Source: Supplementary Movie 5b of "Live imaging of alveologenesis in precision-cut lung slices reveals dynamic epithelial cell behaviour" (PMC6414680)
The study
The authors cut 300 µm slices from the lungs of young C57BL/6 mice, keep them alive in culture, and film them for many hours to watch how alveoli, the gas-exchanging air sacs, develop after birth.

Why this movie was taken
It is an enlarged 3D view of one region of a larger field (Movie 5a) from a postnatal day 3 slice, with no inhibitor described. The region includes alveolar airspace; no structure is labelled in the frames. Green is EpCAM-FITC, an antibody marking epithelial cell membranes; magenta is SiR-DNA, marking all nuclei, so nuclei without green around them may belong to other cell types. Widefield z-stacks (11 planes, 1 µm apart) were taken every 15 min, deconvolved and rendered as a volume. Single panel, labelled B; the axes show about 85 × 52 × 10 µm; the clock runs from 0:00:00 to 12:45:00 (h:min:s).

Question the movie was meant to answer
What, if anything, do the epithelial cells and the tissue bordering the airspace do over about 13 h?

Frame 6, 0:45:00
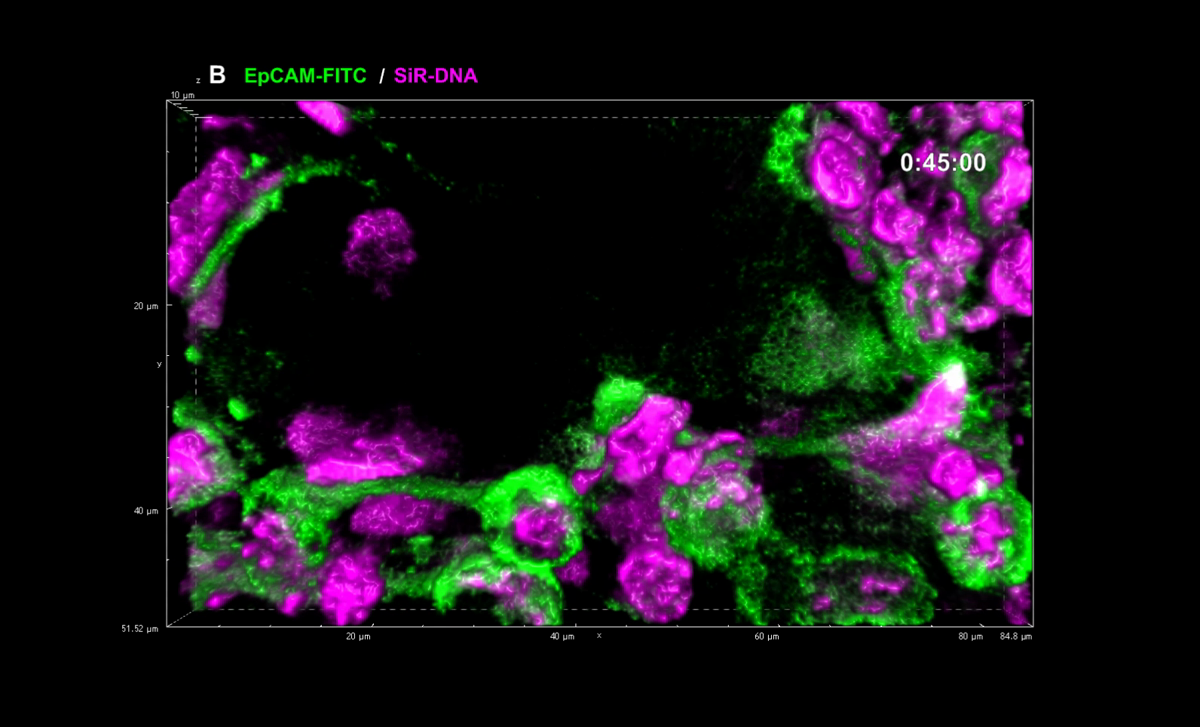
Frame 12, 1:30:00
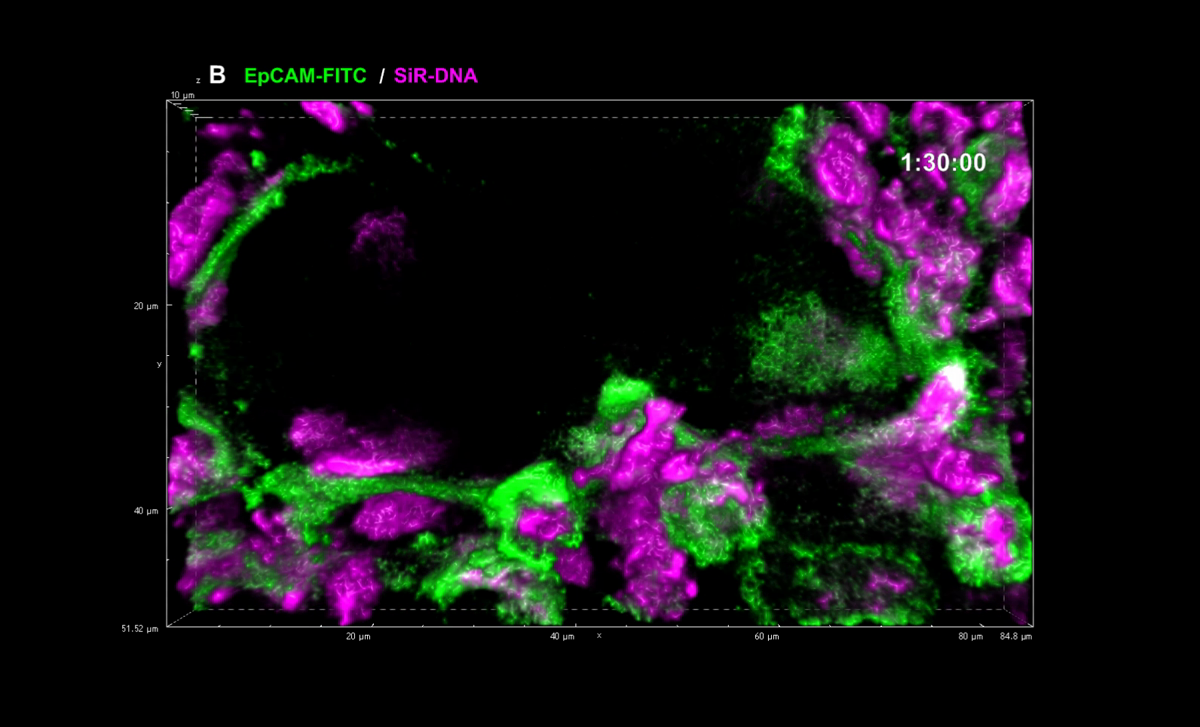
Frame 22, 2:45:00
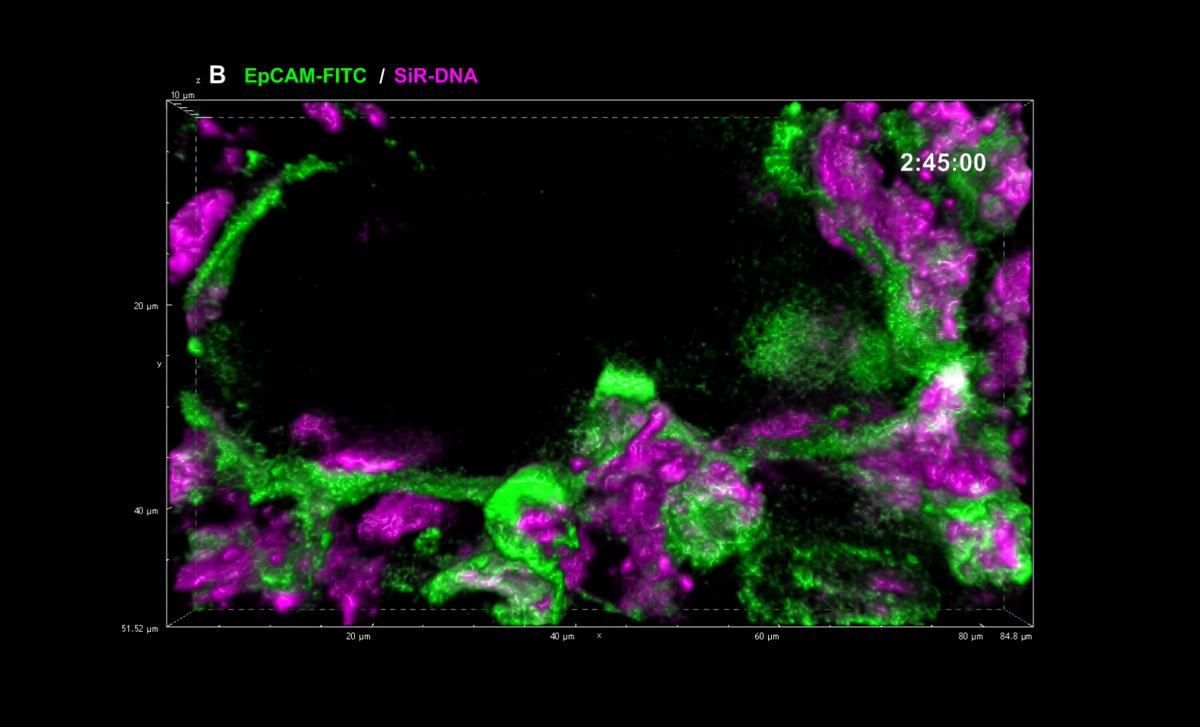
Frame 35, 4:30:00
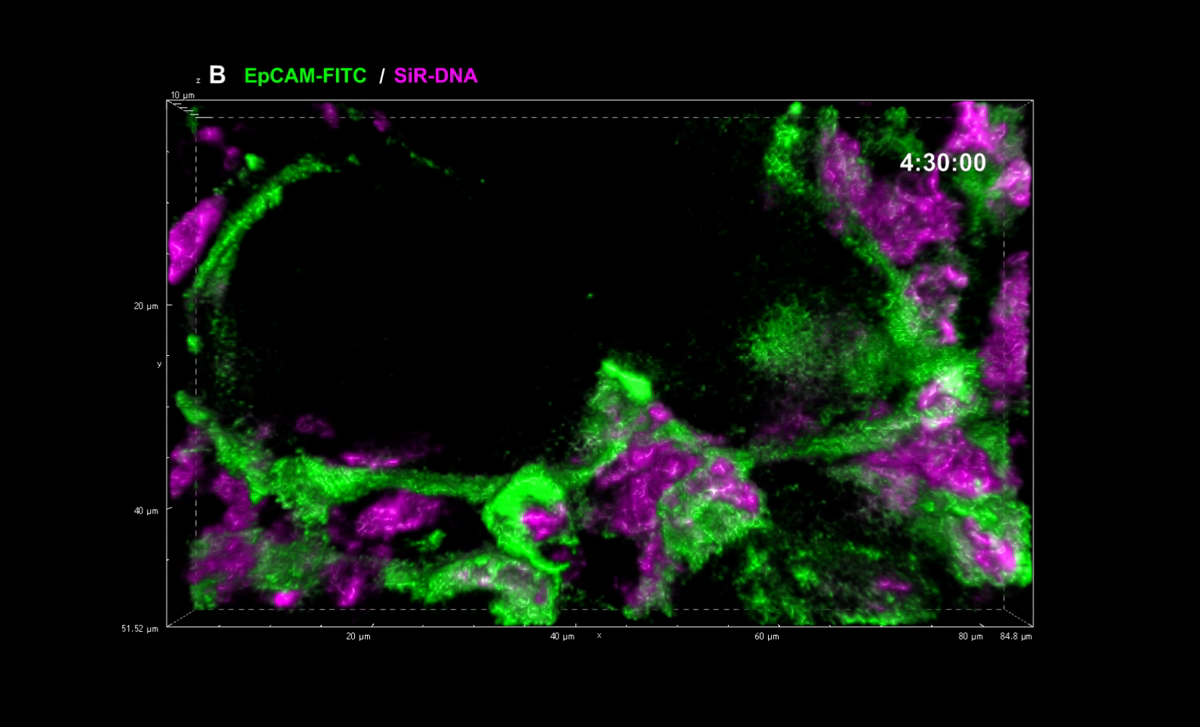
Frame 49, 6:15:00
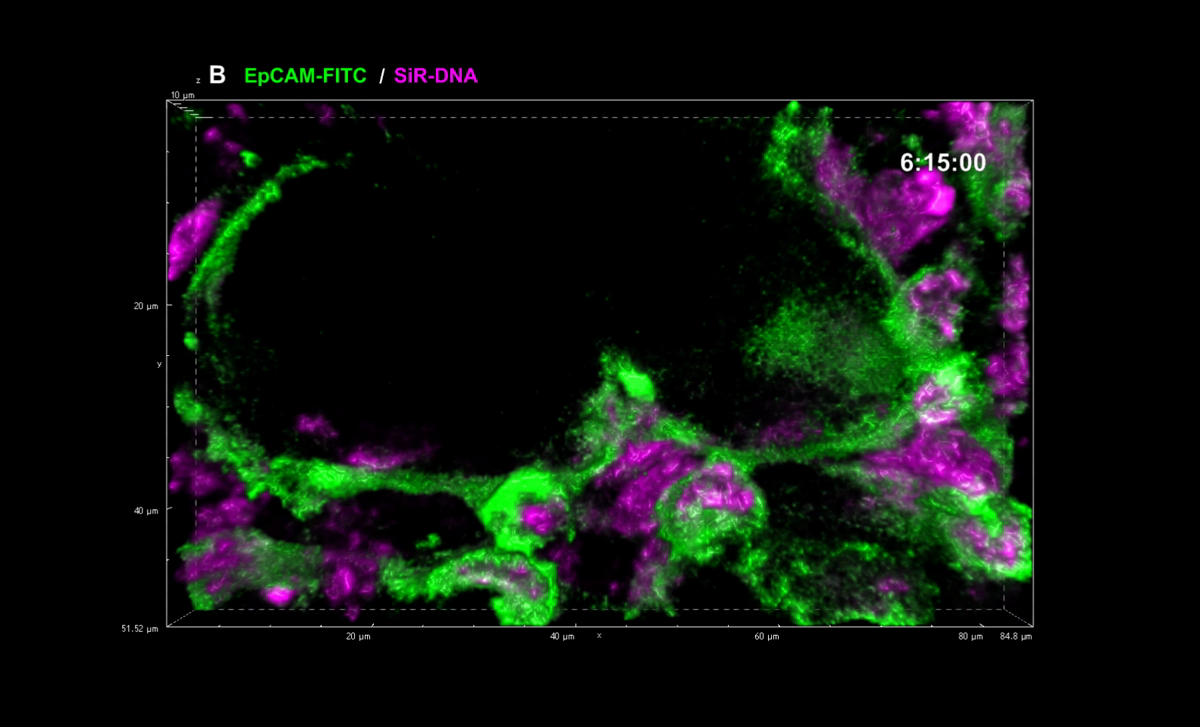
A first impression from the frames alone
Epithelium closes over a crest core that began largely bare of EpCAM. Seen: at 0:00 bright EpCAM-negative nuclei face the lumen. A grainy EpCAM-positive layer grows beneath the cap, a thin line appears on the other flank by about 2:45-3:15, and by 6:15-7:00 one nearly continuous EpCAM layer joins both strands across the crest. Inference: neighbouring epithelial cells spread to cover exposed non-epithelial tissue. This could be developmental sheet extension or repair of a gap made by slicing. Loss of overlying nuclei from the imaged depth could also reveal epithelium already present.

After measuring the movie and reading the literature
Lung ridge lining looks uncovered, probably partly hidden
One ridge bulging into a newborn mouse air sac seems to gain an epithelial covering over about two hours on one side, but a single-plane image at time zero already shows lining on both sides and the 3D rendering hides green under bright nuclei, so much of the change may be a lining coming into view.

The deciding test could not be run: no z-stack is available to show, in depth, whether EpCAM covers this crest at 0 h. What follows concerns 1 ridge, and its cause is inferred.

In a postnatal day 3 lung slice, a ridge projects into an airspace. Its core starts as bright nuclei with little green on them, and a green line later seems to cross it. The first reader proposed that epithelium spreads over exposed tissue.

The change is seen on 1 of 2 flanks. On the left, the lined fraction rises from 0.68 to 1.00 in 2 h in Movie 5A and from 0.55 to 1.00 in 1.5 h in Movie 5B. The right is already 1.00 and 0.92 at 0:00. The crest was therefore not largely bare, and filling is earlier and smaller than stated.

Three results favour a lining coming into view. Fig. 3a, a single plane at 0 h, shows green lines on both flanks. The 5B rendering suppresses green beneath magenta: where 5A green is equal, 5B green is 65 under low magenta and 39 under high. And left-flank green mirrors magenta both ways: it rises as the nuclei fade and falls again when magenta returns late (rank correlation -0.84 early and -0.90 late in 5A), which a lasting cover would not be expected to do.

Other results speak against it. The patch is also dim in 5A at first, and green there rises about threefold, from 65 to 210. Step-to-step correlations in 5A are weak. Fading nuclei elsewhere rarely reveal green: the median of 121 EpCAM-low nuclei is -7.4, and only 5 of 38 matched nuclei gain as much as the crest points, while 8 lose more than 20. Tissue moving into space left by nuclei would give the same inverse pattern. I therefore put unmasking at about 50%, local epithelial closure near 25% and passive or in-depth movement near 20%.

No independent repeat exists. Movie 5A is the same data, and one other wall in this slice (5Ci) also greens as nuclei dim, from 0.26 to 0.39 of its area.

The paper describes the ridge as an EpCAM-positive septum, with EpCAM-negative nuclei at its base noted in the reply to reviewers. PMC11949025 shows epithelial flattening over about 42 h and warns that single-plane septal tips can be parts of mesenchymal rings. What remains new is only a possible fast closure of a small patch, untested. Death of the nuclear cluster and wound repair are also untested; Supplementary Figs 3 and 4 do not settle either.

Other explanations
(1) Neighbouring epithelium moves over, or thickens over, a small gap under the cap on the left flank as nuclei withdraw (about 25%). For: threefold gain in both renderings and rarely matched elsewhere (5 of 38 nuclei). Against: Fig. 3a lining at 0 h; no clear advancing front in the kymograph by eye; later reversal. (2) Passive remodelling or movement in depth: the nuclear cluster collapses or shifts and the cap and strands move into the vacated position (about 20%). For: shrinking lobed nuclei; a fixed line cannot follow the surface; reversal fits it too. Against: nothing measured; no depth view, no death marker on this ridge. (3) Label or display gain alone (about 5%): field green in 5A rises only 44.8 to 49.6 by frame 26, and falls in 5B from 31.3 to 28.0. (4) Slicing-wound repair: untested; the Methods and Supplementary Fig. 3 place imaging in the slice core, which argues against it, but distance to an actual tear is unknown.

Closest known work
PMC6414680 (opened, source): same ridge described as septum extension; differs in not claiming closure over exposed tissue. PMC11949025 (opened, passages): live lung slices show AT2 cells flattening to AT1 over about 42 h and epithelium ballooning through mesenchymal rings; single-plane 'septal tips' were parts of rings. Same general behaviour (epithelial movement and spreading), far slower than about 2 h, and no closure over an EpCAM-negative crest in the passages read. PMC12876308 and PMC5438388 (abstract openings only): epithelial repair in airway slices and in cell culture. Left as new: only the possible fast closure of a small patch on 1 flank of 1 ridge, unproven.

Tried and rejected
First crops missed the crest and were redone (then 9-11). A whole-field green-versus-magenta exclusion was not used as proof, since many nuclei are not epithelial; it was replaced by the matched 5A/5B comparison. Fading as a general, field-wide source of new green was tested and failed. Label gain as sole cause rejected. Movies 13 and 14 not usable. The xz view could not be run.

